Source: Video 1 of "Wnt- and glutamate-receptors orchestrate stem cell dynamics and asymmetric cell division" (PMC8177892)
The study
The authors culture single mouse embryonic stem cells (ESCs), present them with Wnt3a protein fixed to microbeads, and test what Wnt co-receptors, β-catenin and AMPA/Kainate glutamate receptors do in how cells meet the signal and divide. Cytonemes are the paper's name for specialised signalling filopodia, seen as thin protrusions.

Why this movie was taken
It is the wild-type reference for matching movies of knockout lines. Wild-type W4 ESCs, about 4 h after seeding in medium with LIF and without 2i, were stained with CellMask Deep Red, a plasma membrane dye. No beads are mentioned for this movie. Spinning disk confocal, 40x/0.95 air objective, one image every 10 s for 10 min. Inverted greyscale: darker means more dye. The opening view has a clock (min:s) and a 10 µm scale bar. Magnified, contrast-enhanced views are also shown; the last frame appears to be one, without clock or scale bar. The caption says yellow boxes mark magnifications. The dark spots and patches are not identified.

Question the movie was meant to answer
What do the protrusions of a wild-type ESC look like, and what, if anything, do they do over 10 min?

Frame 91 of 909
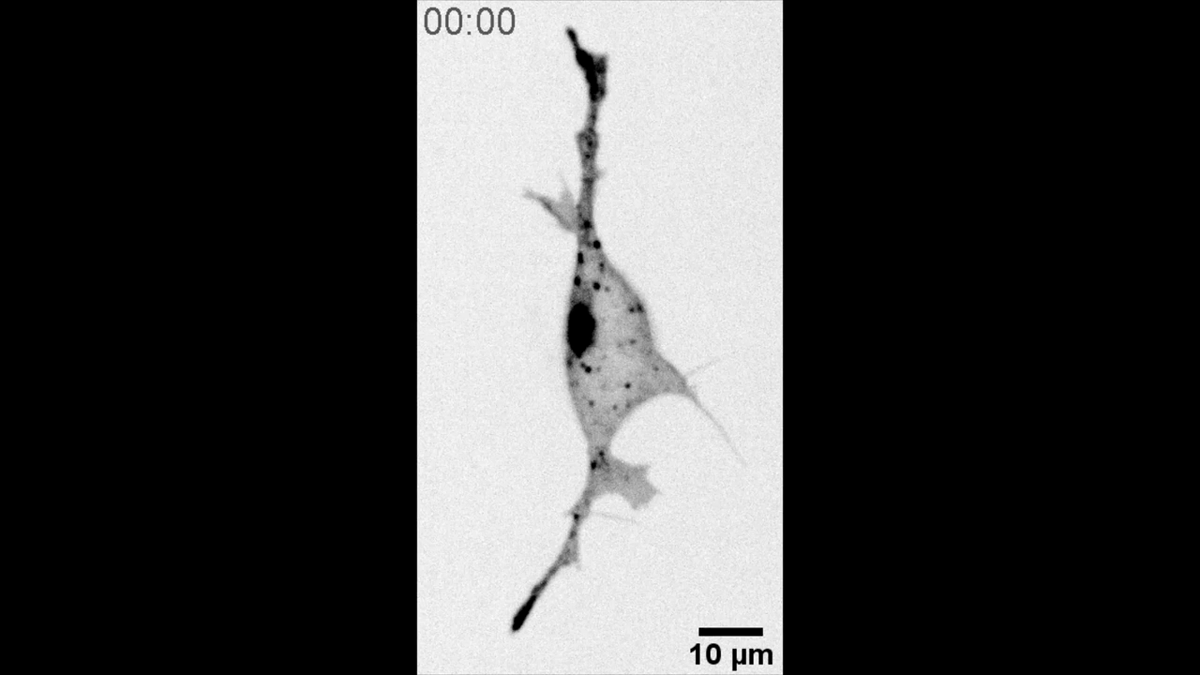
A single mouse ESC is spread out and anchored between two long opposing processes, with finer protrusions reaching into the space around it. CellMask marks its plasma membrane, so the dye shows cell shape and surface but not receptors, actin or Wnt signalling. In other cells, bundled actin filaments push out filopodia while branched actin networks drive broad, flat lamellipodia. The title card calls this cell's protrusions cytonemes. In earlier work on these cells, wild-type ESCs elongate and make mainly two-ended large cytonemes plus smaller thin ones; all contain actin, and tubulin is restricted to the large ones (PMC7132109). Both main processes here would probably count as large cytonemes, and the needles as thin ones.

At 00:00 the cell spans roughly 98 µm, and each main process runs about 30–35 µm from the body to a densely stained end, where membrane is probably folded or thicker. A needle-like protrusion about 14 µm long leaves a tapered corner of the body, with one about half as long beside it, fitting filopodia. Pale, thin sheets with pointed edges branch from both main processes and resemble lamellipodia. The small dark spots may be endocytosed dye; the large patch in the body could be clustered internal membrane, but neither is identified. One frame cannot tell growing protrusions from retracting or stable ones.

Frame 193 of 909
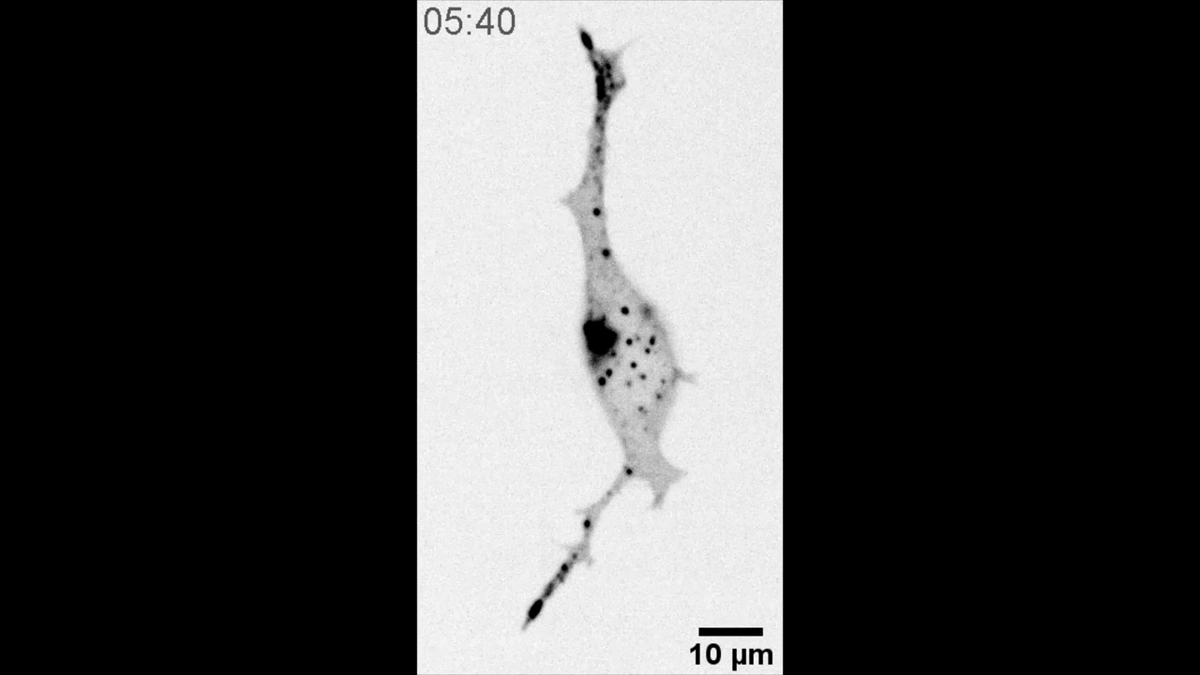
The ESC keeps its two-ended hold while it remodels the protrusions between. The main processes' ends stay about 98 µm apart, so they are probably well adhered, whereas the long side filopodium is transient. It bends by 01:20–01:50 and is sharply kinked from 02:00 to 02:40, with its tip swinging in toward the lower sheet, so the tip is not held. The half beyond the kink is gone by 02:50. A straight 5–6 µm arm persists until 04:40 and has disappeared by 04:50. Each loss takes one 10 s interval, which is fast for actin disassembly alone, so detachment or leaving the focal plane is likely to contribute.

The short protrusion at the corner at 05:40 is not the old shaft's remnant. A small fan about 3 µm long opens there at 05:00–05:20, pointing in a new direction, and has narrowed to a spike by 05:40, probably a local burst of branched actin becoming bundled.

The neck widens as the body spreads into the lower sheet, which splits into points, while the upper sheet shrinks to a small triangle. The spots change position and clumps separate, consistent with mobile, probably endocytic, membrane carried along microtubules. With no beads mentioned, the retraction cannot be read as a Wnt response.

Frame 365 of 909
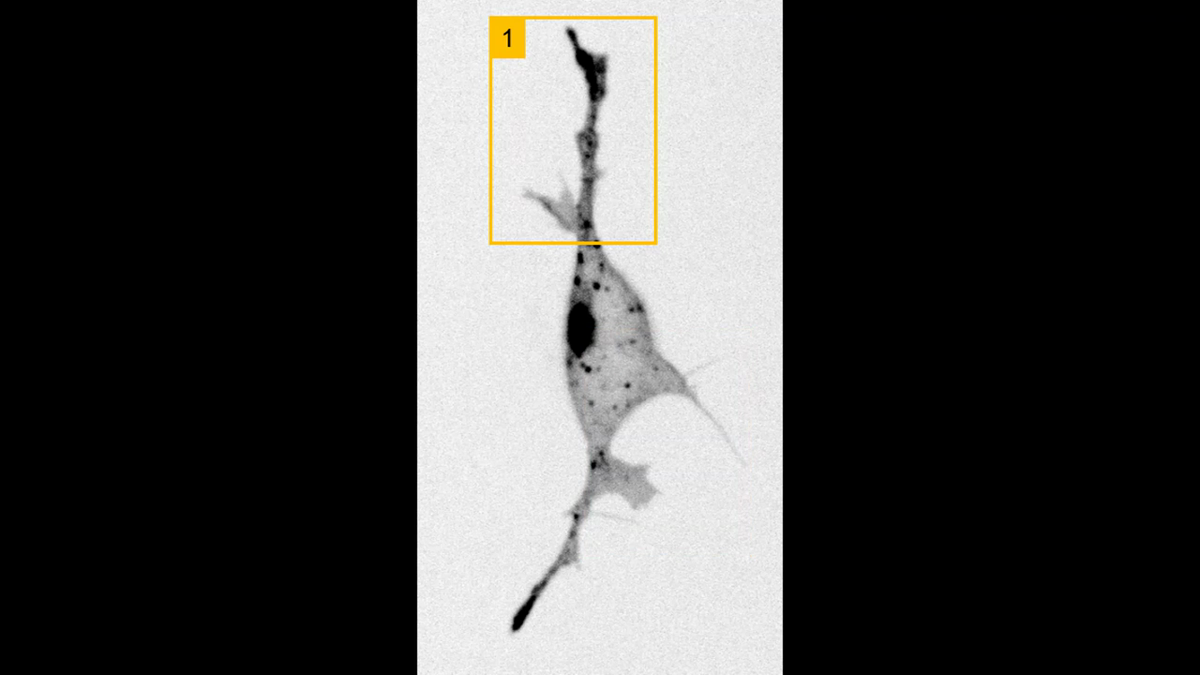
The ESC pushes out a filopodium again from the corner where the last one collapsed, so that side filopodium was transient but its base remains a preferred site. The spike of about 3 µm at 05:40 becomes a thin needle of roughly 7.5 µm by 07:10, with a tapered base, and about 11 µm by 08:30. Growth is nearly steady at about 3 µm per minute, then stops: the needle holds near 10–11 µm until 09:20 and its visible length is back to about 7 µm by 09:30 and at 10:00. Retained adhesions or actin-nucleating proteins at the corner probably let actin polymerisation outpace rearward flow, until the balance reverses; a tip moving through the focal plane could add to or subtract from the apparent length.

The upper sheet's point extends briefly near 07:10, then thins, and a dark spot has entered its base by 08:40. In the body, a large spot appears beside the main patch by 07:10 and has moved to the root of the upper process by 08:50, while another enlarges as neighbouring spots meet it, perhaps through clustering or fusion.

The boxed view matches the opening cell and does not advance during its display. Its long filopodium and broad sheets are therefore the starting state, not further growth.

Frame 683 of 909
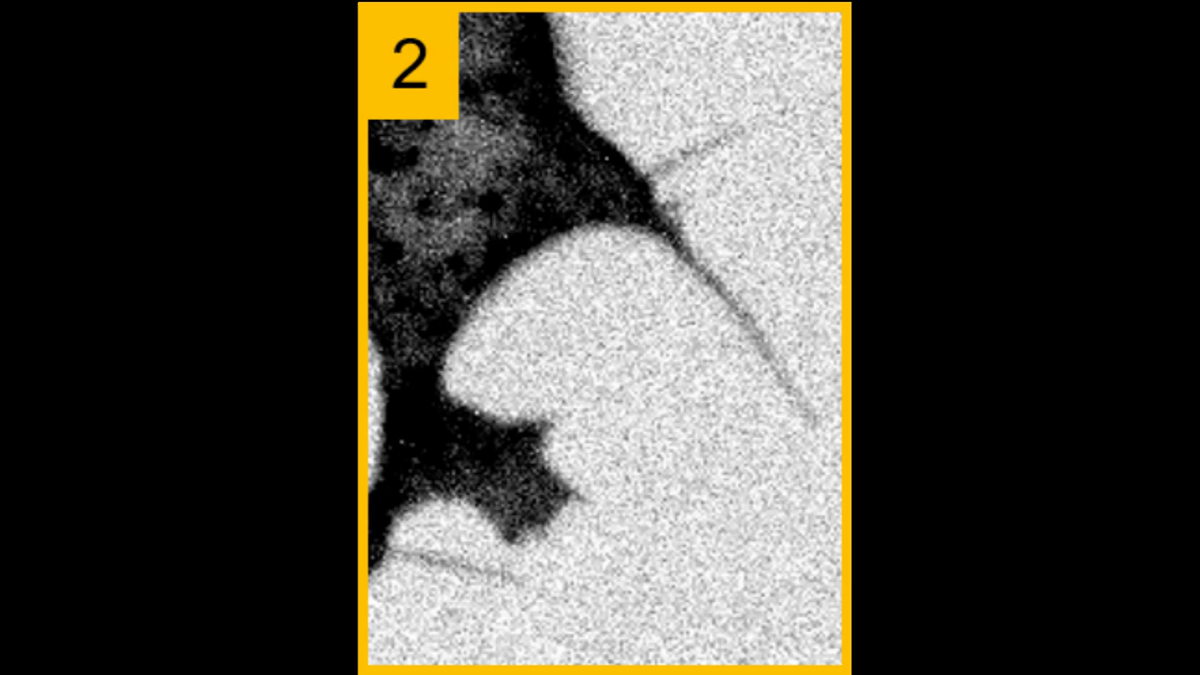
The ESC's upper main process keeps remodelling along its length while its far end barely advances, in a magnified replay of the 10 min. The flank sheet swings toward the far end over the first 02:00 with several fine spikes, spreads along the shaft by about 03:20, then collapses to a small triangle by 04:00. A needle of about 4 µm grows from the opposite flank by 08:40 and is gone by about 09:20. A thin fan opens at the far end around 04:40–06:40, and a lobe reaches about 2 µm past the tip near 07:20 before withdrawing by 08:00. Dark spots move within the shaft. If this is one of the large cytonemes, which contain tubulin as well as actin in these ESCs (PMC7132109), microtubules could support the shaft and carry the spots while actin turns over at its edge.

The second magnified view returns to the opening state, so it adds no growth or retraction, only structure. The long filopodium continues smoothly from the tapered corner and thins toward its tip, fitting a stiff actin bundle rooted in the cortex, though CellMask shows only its membrane sleeve. A filopodium about 6 µm long leaves near the same corner at a steep angle, and another of roughly 8–9 µm leaves the lower process beyond the sheet. The cell can therefore build filopodia at several sites, in different directions, with no bead mentioned.

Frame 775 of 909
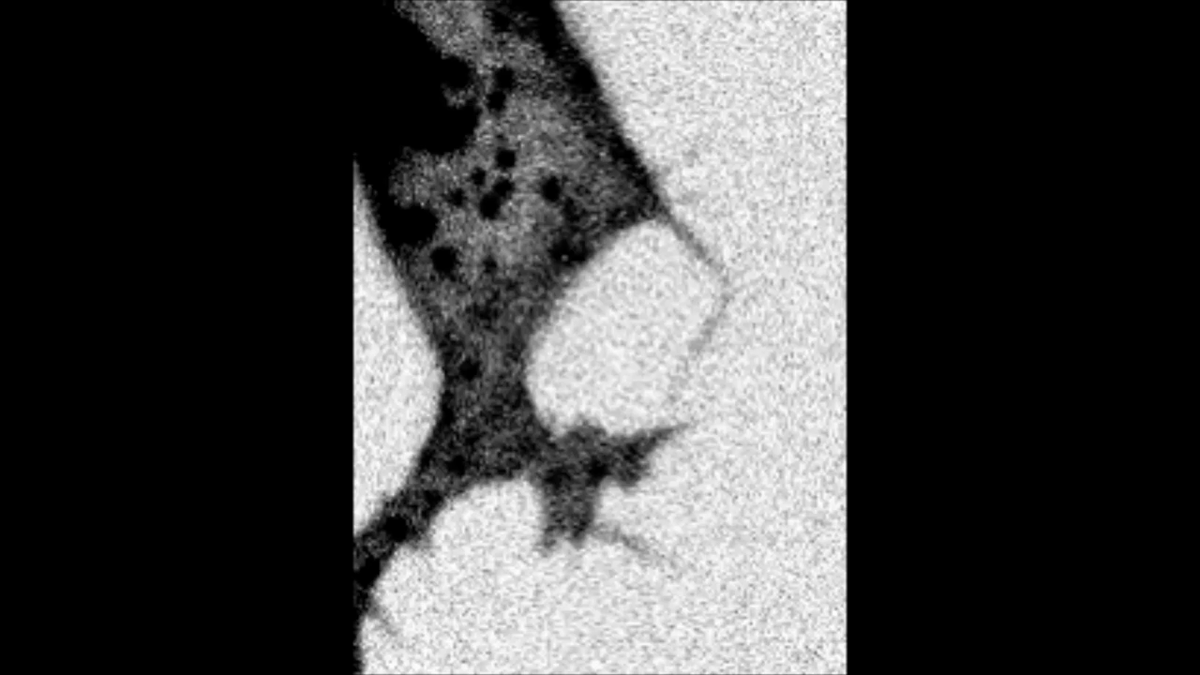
The ESC is turning over its protrusions one by one while its body shifts toward them, in a magnified replay of roughly the first 02:40. The long filopodium folds at one point: that hinge stays put while the distal half swings inward until its tip meets, or overlaps in projection, the pointed corner of the cell's own lower sheet at 02:30, and both arms remain nearly straight. Summed length falls only slightly, from about 14 to 13 µm, so this is mainly bending. In other cells, including those with free tips, twist built up in the actin shaft makes filopodia buckle and sweep (PMC8960877); here a bundle weakened or adhered at the hinge is also possible.

Meanwhile the short neighbour at the corner fades away and the lower process's filopodium shrinks to a stub, but a new one of about 5 µm emerges from the sheet. The sheet first broadens, then splits into pointed lobes, perhaps as branched actin collapses between bundled ribs.

Both edges of the neck move about 4–5 µm the same way while the corner holds still and the main processes' ends shift only about 1 µm, so the neck is displaced more than stage drift could explain, and widens a little, probably by uneven actomyosin pull between adhesions.

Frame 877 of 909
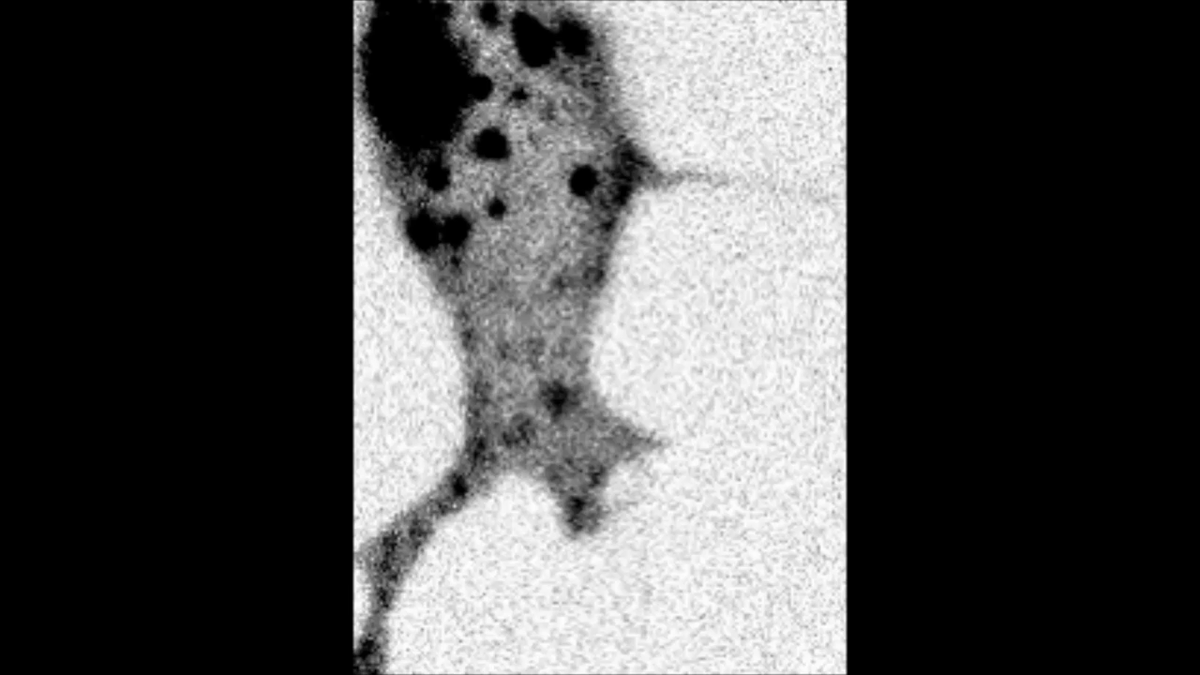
The ESC loses the kinked filopodium in two abrupt steps, then builds another from the same corner in a new direction. Just after its tip reached the lower sheet, the roughly 7 µm distal arm vanishes within 10 s (by 02:50), while the straight 5–6 µm proximal arm holds its angle for almost two minutes, fading before it disappears by 04:50. A loss faster than 0.5 µm per second, over ten times the rate at which the next filopodium grows, suggests breakage, release or leaving focus rather than steady disassembly.

The corner then opens a small fan at 05:00–05:20, which narrows to a spike by 05:50 and extends as a needle. In vitro, branched Arp2/3 networks can reorganise into filopodia-like bundles with fascin (PMC2538570), so conversion of the fan into a filopodium is plausible here. The needle lengthens steadily and runs out of the magnified view by about 08:20.

The lower sheet narrows to two points; one extends a thin tip at about 05:00 and again at 06:50–07:50, when it reaches about 7 µm and swings before being lost. The neck widens by about a third, so it spreads as well as shifts, probably as tension relaxes. Dark spots appear at the neck and along the lower process, then become fewer there, suggesting membrane traffic. With no bead mentioned, this turnover looks like baseline exploratory behaviour.

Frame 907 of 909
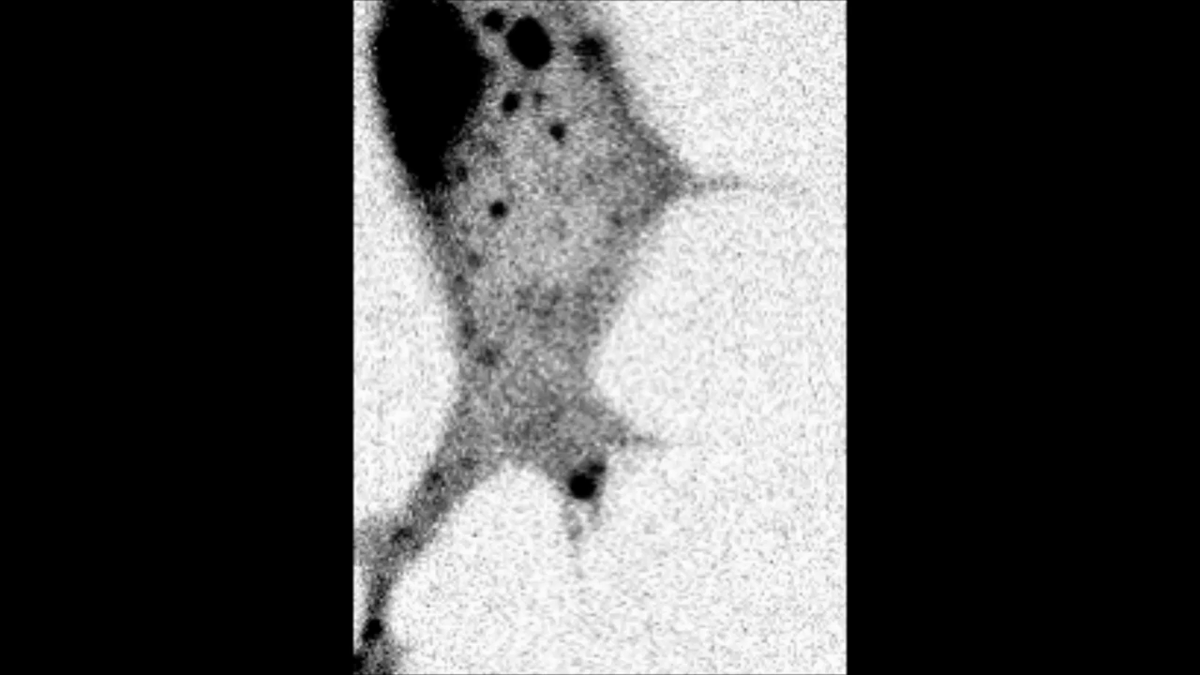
The ESC advances the corner behind its new filopodium as the filopodium's visible end draws back. The corner moves outward about 2 µm and broadens into a thin wedge, as if branched actin were filling in around the filopodium's base. The shaft still reaches the edge of the magnified view for most of this interval, then fades back to about 7 µm late on. The advancing base accounts for part of that shortening; the distal part has either retracted or left focus.

The lower sheet keeps two points but thins: one narrows to a spike, and the other loses its broad end, leaving a faint filament beyond. This suggests that branched actin is withdrawing from around thinner bundled cores.

A spot moves from the neck toward that second point, while spots along the opposite flank join or overlap the main patch. Probable endocytic membrane is therefore travelling both ways. The movie ends with protrusions still changing, and with no bead mentioned, nothing ties this to Wnt contact.

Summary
This mouse ESC probably balances adhesion, actin growth and contractile pull: two main processes hold it while finer protrusions turn over. CellMask shows only membrane, so the actin and myosin roles come from other work. At 00:00 the cell spans about 98 µm, with lamellipodium-like sheets on both processes and a 14 µm filopodium at a body corner. That filopodium bends by 01:50 and folds at one hinge, and its tip reaches the cell's own lower sheet at 02:30. The arm beyond the hinge is gone by 02:50; a 5–6 µm arm persists to 04:40 and is gone by 04:50. The same corner then opens a small fan, which narrows into a new filopodium in a new direction. It grows at about 3 µm per minute to about 11 µm by 08:30, holds, then its visible part falls to about 7 µm by 09:30 as the corner advances. Meanwhile the lower sheet splits into points and thins, the neck shifts and widens, and dark spots, probably endocytic membrane, redistribute. The upper process gains and loses a flank sheet, side needles and a fan at its far end, yet both main processes keep their hold.

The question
The movie answers this well for one cell. Frames 91 and 683 show thin, needle-like filopodia of about 6–14 µm beside broad, pointed sheets, on a body held between two processes of about 30–35 µm. In this group's earlier work, wild-type ESCs make mainly two-ended large cytonemes plus smaller ones (PMC7132109), so the long processes probably count as cytonemes too. Over 10 min the fine protrusions bend, shorten, vanish and re-form within a few minutes, while the sheets split and thin (frames 775, 821, 877, 907). The long processes keep about the same end-to-end distance but remodel along their length (frames 491, 551, 587). The movie cannot show whether any protrusion is signalling, because no bead is mentioned and no receptor is labelled. One cell cannot establish typical wild-type number, length or lifetime, and faint tips leaving focus make lengths minimum estimates.

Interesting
1. The corner that loses its filopodium first opens a fan, which then narrows into another filopodium in a new direction (frames 811, 821, 835, 877). Branched actin may be bundled into the new shaft at a retained adhesion. I am fairly sure of the sequence, unsure of the cause. Test: image labelled paxillin, Arp2/3 and VASP or formins with LifeAct, block Arp2/3, and compare emergence sites with chance across many cells.

2. The folded filopodium's tip meets the cell's own sheet, and within about 20 s the roughly 7 µm distal arm is gone (frames 773, 775, 779). It may have broken, been taken up by the sheet, or lifted out of focus. The fold and sudden loss are clear; true contact and true loss are less certain. Test: fast z-stacks with labelled actin and fascin, then fascin inhibition.

3. A dark spot travels from the neck into a lower-sheet point late in the movie and stays there as that point thins (frames 877, 895, 907). Membrane recovered from the sheet may collect there, but a spot also sat in the same point when it extended a thin tip (frames 847, 857), so transport may be coincidental. My confidence is low. Test: track Rab5 and Rab11 alongside CellMask, disrupt microtubules or block dynamin, and ask whether spot arrival precedes thinning.

